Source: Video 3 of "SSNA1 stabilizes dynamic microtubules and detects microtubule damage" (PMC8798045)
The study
The authors use purified proteins and TIRF microscopy, without cells, to test what the human microtubule-associated protein SSNA1 does on dynamic microtubule ends and on the microtubule lattice.

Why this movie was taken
It is a wash-in experiment. Microtubule extensions were first grown for about 15 min from surface-attached GMPCPP-stabilized seeds with 15 µM tubulin (bovine brain) and no SSNA1. Filming starts before the exchange; at about 2 min on the clock the solution is replaced by 15 µM tubulin plus 2.5 µM Alexa 488-labelled SSNA1 (15% labelled). Seeds, lattice grown before the exchange, and lattice grown after it can thus be compared. Four labelled panels show the same field: Tubulin (top left, grey), SSNA1 (top right, grey), Seeds (bottom left, grey) and Merge (bottom right: tubulin extensions magenta, seeds red, SSNA1 cyan). The clock is min:s and runs from 00:00 to 16:40, one frame every 5 s. Scale bar 10 µm. Sample held at 35 °C.

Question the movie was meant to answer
After SSNA1 is added, where along the microtubules does its signal appear, does it differ between seeds, older lattice and newly grown lattice, and how does its distribution change over time?

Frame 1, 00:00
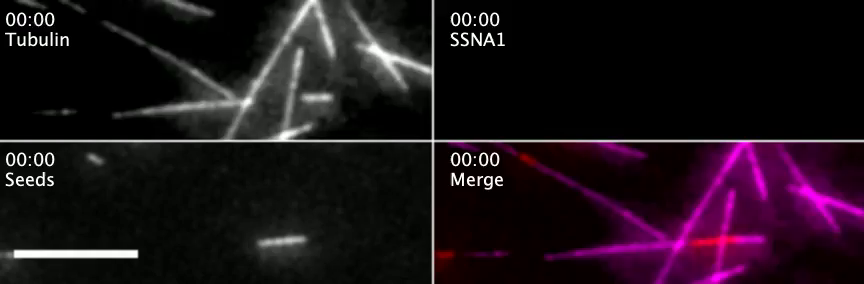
Dynamic microtubules are growing here from purified tubulin alone. αβ-tubulin carrying GTP adds to the ends of stabilized seeds, and hydrolysis after incorporation leaves a mostly GDP lattice behind a GTP-rich cap. When the cap is lost the end shrinks rapidly (catastrophe), and it may later regrow (rescue). The GMPCPP seeds hydrolyse their nucleotide very slowly and do not depolymerize on this timescale, so three kinds of lattice can be compared: seed, extension grown before the exchange, and extension added afterwards. SSNA1 is a small coiled-coil protein that self-assembles into fibrils in other work. The wash-in asks whether it recognizes a particular lattice, a growing end, or any exposed tubulin, and how quickly it builds up.

At this moment the system is in its tubulin-only state. After about 15 min of growth, long extensions cross the field, many from seeds lying outside it. The central seed carries a long extension on one side and a short one on the other; the long side is probably the faster-growing plus end, although one frame cannot show polarity or whether any end is growing or shrinking. The SSNA1 channel is dark along seeds and extensions alike, as expected before the exchange, which gives the baseline for later binding.

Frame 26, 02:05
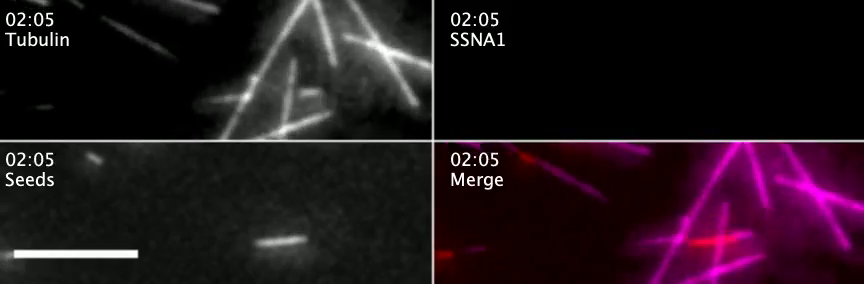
Spontaneous dynamic instability plays out here in tubulin alone. The central seed's long extension grows slowly at about 1 µm/min until around 01:25, pauses, then undergoes catastrophe and loses roughly 9 µm from 01:40 to 02:05, close to 22 µm/min. Growth waits on GTP-tubulin arriving one dimer at a time, whereas shrinkage releases strain in the GDP lattice as protofilaments probably peel outward. The growth rate fits a plus end. The seed's short opposite extension also lost about 1 µm, at about 01:40, while the seed itself remains, as GMPCPP lattice should.

The long oblique extension and the faint one beside the edge seed also shorten after 01:45, while others, including one below the central seed, keep elongating. Tubulin is therefore still polymerizing. Four ends turning to shrinkage within about 20 s could be chance, or a brief tubulin dilution or cooling as the exchange was prepared, although the central catastrophe began before the stated 2 min.

SSNA1 is still undetectable on every lattice, so these shortenings cannot be assigned to it.

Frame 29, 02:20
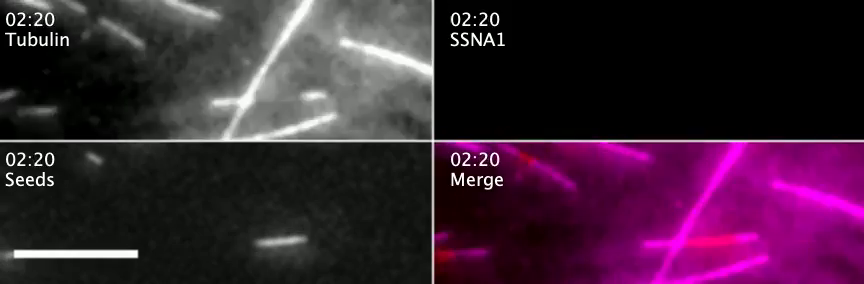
The solution exchange is probably happening now, adding mechanical force to dynamic instability. The extension from the upper seed stays anchored but bends sharply by 02:10, swings through 02:15 and points back along its original direction by 02:20, as a flexible polymer held at its base would do in a transient flow. It also appears to shorten by roughly 3 µm, probably by depolymerizing, though tilt out of the TIRF field could contribute.

Several long microtubules, including the steep one below the central seed, disappear within 5 s. At about 20 µm/min, shrinkage would remove under 2 µm, so flow more likely carried them away or lifted them.

The central seed's longer extension is no longer shrinking continuously after 02:10: about 3–4 µm remains, consistent with a pause or rescue. Tubulin fluorescence rises around the filaments, possibly as fresh solution arrives. SSNA1 remains undetectable on every lattice, so nothing visible links it to this arrest.

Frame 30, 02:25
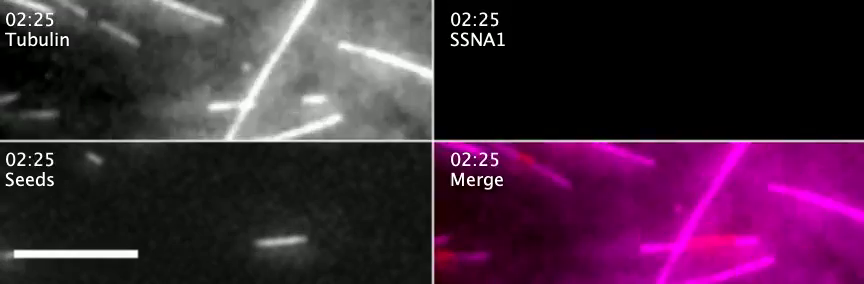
The microtubules are settling after the exchange and their ends are probably returning to polymerization, with no detectable SSNA1 involvement yet. The central seed's long extension has stopped losing tubulin and its tip sits a few tenths of a micrometre further out. The oblique extension below and one near the top also gain roughly 0.2–0.4 µm along their own axes, as expected if GTP-tubulin is rebuilding or maintaining end caps. The whole field shifts by about 0.3 µm, so one 5 s step cannot give a growth rate.

The upper seed's extension behaves differently, losing perhaps another 0.5 µm. That fits continued depolymerization, although tilt away from the surface remains possible. Neighbouring ends in the same solution are thus still in different states.

Tubulin fluorescence in solution rises further, probably as the new mix spreads. SSNA1 remains undetectable on seeds and extensions, so if it has arrived, it has not yet accumulated enough to be seen.

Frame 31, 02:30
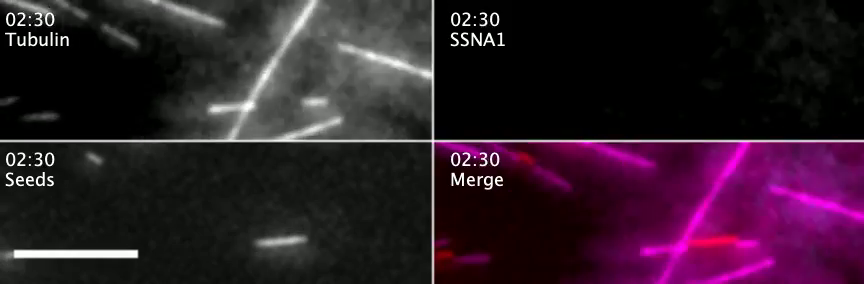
SSNA1 has probably reached the microtubules but is still mostly in solution. Its first detectable signal is a faint, mottled haze on the side of the field where tubulin background is also brightest, with no line following any seed or extension. Freely diffusing SSNA1 would look like this. Its one-sidedness could reflect incomplete mixing or uneven illumination, so it does not yet show a binding preference. Any bound SSNA1 remains too sparse to distinguish.

The microtubule ends hold their lengths to within the roughly 0.2 µm field shift, including the central seed's two extensions. The upper seed's extension also stays put, whereas depolymerization at 20 µm/min would have removed about 1.7 µm, so this weakens the earlier suggestion of continued shrinkage.

Tubulin background drops while the microtubules themselves dim, which points to focus or illumination; the earlier rise may therefore not have been simply the new mix spreading.

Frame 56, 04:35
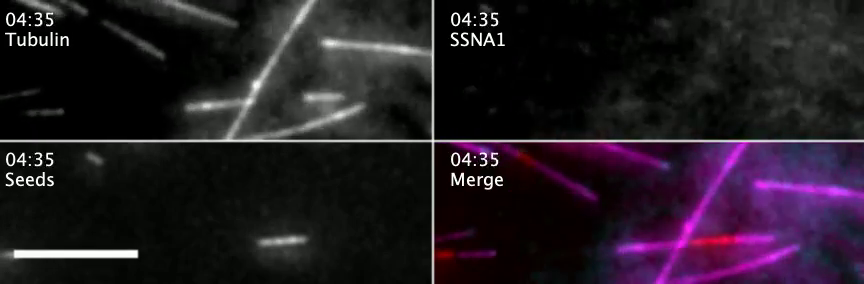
The surviving ends are polymerizing again, while SSNA1 is probably just beginning to bind extensions. The central seed's longer extension gains about 2 µm in just over two minutes and its opposite end about 1.4 µm. The upper seed's extension and the lower oblique one each add roughly 2 µm. No tracked end shows a net loss. Rates near 1 µm/min resemble the tubulin-only growth before the exchange, so SSNA1 has no clear effect on elongation yet. The absence of a catastrophe could be chance among so few ends.

SSNA1 haze strengthens and spreads, still unevenly. Above it, faint SSNA1 signal repeatedly marks the outer part of the upper-right extension from 02:50, and by 04:15–04:35 appears near a few other growing tips. The central GMPCPP seed shows no clear enrichment. This hints at a preference for ends or newly grown lattice, perhaps from sparse early binding, but contrast is too low to exclude overlap with haze. The upper-right extension also swings while growing, indicating incomplete surface tethering.

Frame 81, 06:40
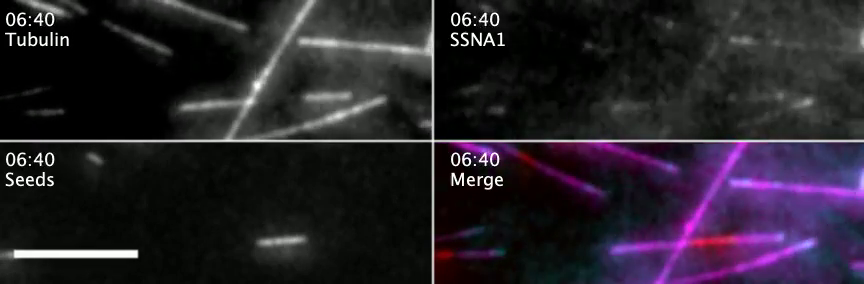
SSNA1 is now accumulating on microtubules, mainly on the outer, recently grown parts of extensions. Its patches persist and brighten near several tips, most clearly on the lower oblique extension. On the central seed's longer extension, faint SSNA1 covers roughly the outer 2.5–3 µm and fades inward, somewhat more than the 2 µm net length added since the exchange, so a little may lie on older lattice. The GMPCPP seed remains unenriched. This strengthens the earlier hint of a preference for new lattice. SSNA1 may bind at or near growing ends and remain as they advance.

Dynamic instability continues. The upper-right and lower oblique extensions each gain about 1.8 µm, near 0.9 µm/min. The upper seed's extension loses about 1.2 µm between 05:05 and 05:15, and the central seed's longer extension loses about 1.3 µm between 05:20 and 05:25; both then regrow. Each loss ends in lattice that already carried faint SSNA1. SSNA1 could favour such rescues, but two brief events, close to labelled tips, cannot show it. The central seed's opposite end grows more slowly than before, at about 0.4 µm/min.

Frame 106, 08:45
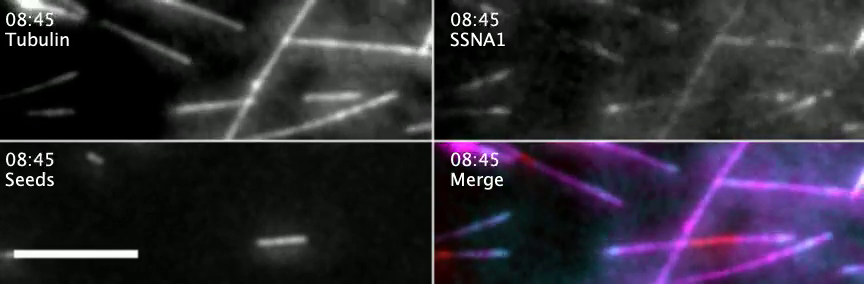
SSNA1 is settling onto young lattice rather than tracking the advancing tips. The upper seed's extension grows about 1.7 µm, near 0.8 µm/min, and SSNA1 builds into a stretch along its outer part; by 08:25 newer tubulin projects beyond the brightest SSNA1. The central seed's short extension adds about 0.8 µm, and its SSNA1 spot lies near its earlier tip position. Binding that is slow relative to growth, perhaps helped by SSNA1 self-assembly, would leave such a gap, although two tips are little evidence.

SSNA1 now covers several micrometres of the fast extension beside the edge seed, which grows about 1.2 µm/min. By contrast, the central seed's longer extension hardly advances overall while SSNA1 concentrates near its tip, so slow or paused ends may give SSNA1 more time to accumulate; SSNA1 slowing that end is equally possible. Weak SSNA1 also lines the long diagonal microtubule, so binding is not exclusive to tip regions. The central GMPCPP seed remains unenriched.

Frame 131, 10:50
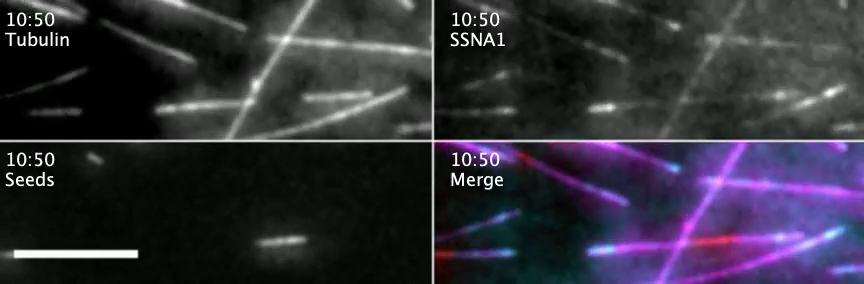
SSNA1 is thickening where microtubule ends linger, and two shortenings stop at SSNA1-bearing lattice. The upper seed's extension loses about 1.7 µm between 08:45 and 08:55, mostly the SSNA1-poor tip, stops at its brightest SSNA1 patch, then regrows almost 2 µm, near 1 µm/min. The fast extension beside the edge seed loses about 0.9 µm between 10:05 and 10:20, stops close to the outer edge of its own patch and regrows. SSNA1 may have resisted protofilament peeling at both places, but tubulin alone also undergoes rescue, and these are only two events.

The central seed's longer extension resumes growth despite its SSNA1-marked tip, adding about 1.4 µm by roughly 10:00, so that SSNA1 did not block elongation. The tip then stalls while SSNA1 brightens over the outer 2 µm, the newly added stretch plus the place where the tip had lingered. The barely advancing upper extension likewise gains a brighter SSNA1 tip. This fits slow accumulation, perhaps through self-assembly, although SSNA1 could also promote stalling.

On the central seed's opposite end, growing near 0.4 µm/min, SSNA1 still lags behind the tip. The diagonal lattice stays weakly labelled and the GMPCPP seed at most faintly so.

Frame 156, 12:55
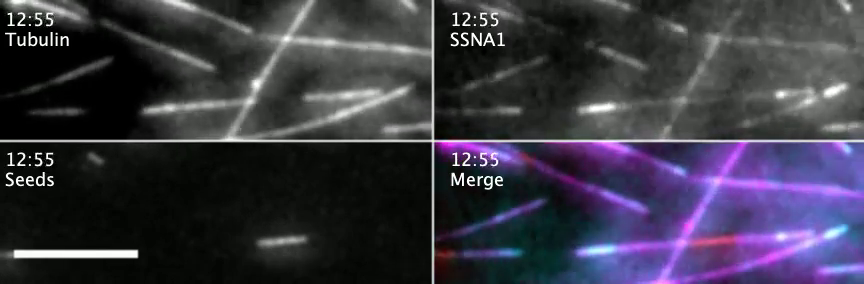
SSNA1 is now building up on lattice that polymerized in its presence and staying there, which leaves a distinct inner boundary. On the central seed's longer extension, the bright SSNA1 stretch grows from about 2 to 3 µm while its inner edge stays put. The stalled tip resumes growth and adds about 1 µm, with fainter SSNA1 on the newest tubulin. This suggests binding that lags incorporation and spreads little into older lattice. On the upper seed's extension, separate SSNA1 patches consolidate into a stretch of about 4 µm, again within roughly the length gained since the exchange.

No tracked end shows catastrophe. Faintly labelled extensions beside the edge seed and from the upper seed grow at about 0.9–1.1 µm/min, while SSNA1-bright ends manage only about 0.3–0.5. SSNA1 may slow growth as it accumulates, or slower ends may simply allow denser binding; if the slow ends are minus ends, polarity would also contribute. Older lattice stays weakly labelled, and the GMPCPP seed remains unenriched.

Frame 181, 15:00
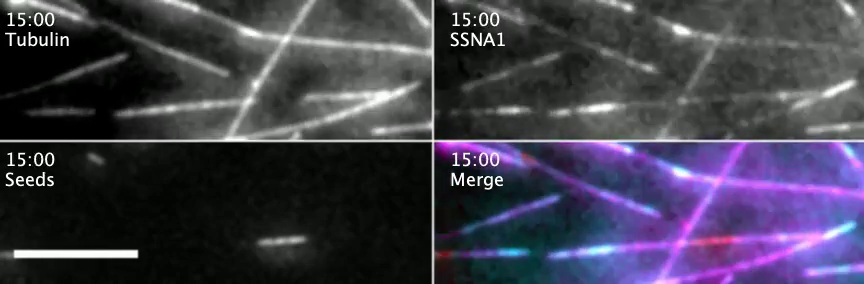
SSNA1 is now seeding new patches on freshly polymerized lattice as older patches stay in place. The central seed's longer extension adds about 2 µm, near 1 µm/min, and its bright SSNA1 stretch keeps its inner boundary. By about 14:20 a separate SSNA1 patch appears near the advancing tip, with a dimmer gap between the two, then lengthens by 15:00. New nucleation on young lattice, with self-assembly probably extending each patch, would explain this better than one patch sliding outward with the tip.

The same end weakens the earlier link between dense SSNA1 and slow growth: it now elongates at its tubulin-only rate with dense SSNA1 behind it. SSNA1 at the tip itself could still matter. The upper extension also brightens near its end, but from about 13:20 the tip of the upper-right extension meets and overlaps it there, and tubulin brightens as well, so two microtubules now contribute and the rise need not mean denser SSNA1.

The upper seed's extension hardly grows until about 14:00, then resumes, gaining about 1.2 µm overall. The opposite end's SSNA1 patch looks dimmer, so some dissociation is possible, or a focus change. No tracked end shows catastrophe, older lattice stays weakly labelled, and the GMPCPP seed is at most faintly so.

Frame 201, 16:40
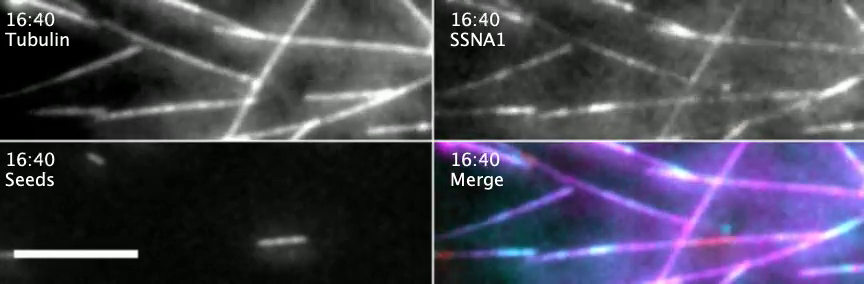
Growing ends now outrun the SSNA1 assembled behind them, leaving dense SSNA1 as a record of earlier lattice rather than a tip mark. The central seed's longer extension adds about 1.6 µm, near 1 µm/min, and passes alongside the opposing tip near the edge seed. Its two SSNA1 patches stay in place, the outer one lengthening toward the tip, which again favours new nucleation and local self-assembly over sliding.

The upper seed's extension gains about 2 µm, with SSNA1 sparse on its newest tubulin. The upper-right extension grows about 2 µm alongside the upper extension and past its bright patch, separating as a free prong that carries little SSNA1. The upper extension's own tip is hidden in the overlap, so whether it has resumed growth is unclear. Dense SSNA1 on one microtubule thus does not visibly hinder a neighbour growing along it.

No tracked end shows catastrophe. Without a control filmed equally long, stabilization by SSNA1 remains plausible but unproven. An SSNA1 spot appears at the central seed at about 15:35 but later lies beside it, so it is probably a loose or loosely tethered cluster. The GMPCPP seed is otherwise only faintly labelled, below older lattice, which itself stays far dimmer than the dense patches.

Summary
Purified tubulin adds slowly to microtubule ends and leaves rapidly when a protective cap is lost. Before SSNA1, the central seed's longer extension grew at about 1 µm/min, then lost roughly 9 µm between 01:40 and 02:05. The exchange, probably visible at 02:10–02:20, bent or removed other microtubules.

From 02:30 to 04:35, growth resumed near its earlier rate while SSNA1 appeared as haze, then faintly near some tips. By 06:40 it marked outer, young lattice. SSNA1 built into dense stretches by 10:50–12:55, especially where ends had lingered, and these stayed put. By about 14:20, a new patch formed further out on the central extension, while several tips outran dense SSNA1 by 16:40. Slow binding, perhaps with self-assembly on young lattice, explains this better than tip tracking. Four brief shortenings of about 1–2 µm were followed (05:05–05:15, 05:20–05:25, 08:45–08:55, 10:05–10:20), but no tracked end showed a long catastrophe after SSNA1 arrived.

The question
Partly answered. SSNA1 is densest on lattice grown after the exchange, weak on older lattice and weakest on the central seed (10:50, 12:55, 15:00). Late in the movie its dense stretch on the central extension is about four or five times brighter than the older lattice. It changes from faint signal near tips to stationary dense stretches, with later patches further out.

On the central seed's longer extension, dense SSNA1 does not begin at the 02:25 tip position. It begins about 2 µm further out, near the 06:40 tip; the post-exchange lattice in between is little brighter than old lattice, so growth in SSNA1's presence is not enough for dense labelling. The preference rests on few microtubules, and haze and overlapping filaments limit comparisons. In the study's companion movie, SSNA1 coats GMPCPP microtubules within 5 min, so the seed's weak label here is unlikely to reflect an inability to bind.

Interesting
1. Dense SSNA1 marks places where ends lingered: the central extension's dense stretch starts at its 06:40–08:45 tip and ends at its 10:00–11:15 stall, and the slow upper and lower oblique ends brighten by 10:50. Slow ends may allow accumulation, or SSNA1 may cause the stall. After about 13:20 the upper end is overlapped by the upper-right extension and no longer informative. Association: moderately sure; cause: unsure. Test: vary growth rate with tubulin concentration and time SSNA1 arrival against pausing, using polarity-marked seeds.

2. SSNA1 forms separate patches with a dimmer gap (14:20–16:40), suggesting nucleation followed by cooperative assembly. Moderately sure, though lattice defects could also recruit it. Test: single-molecule imaging, bleaching recovery and assembly-deficient mutants.

3. All four later shortenings stop in or at the edge of SSNA1-bearing lattice, most clearly on the upper seed's extension at 08:55. SSNA1 could resist protofilament peeling. Low to moderate confidence: most young lattice carries some SSNA1, so coincidence is likely to be common, and tubulin alone also rescues. Test: an equally long mock exchange without SSNA1, and tubulin washout with SSNA1 retained, asking whether shrinkage stops at patches.

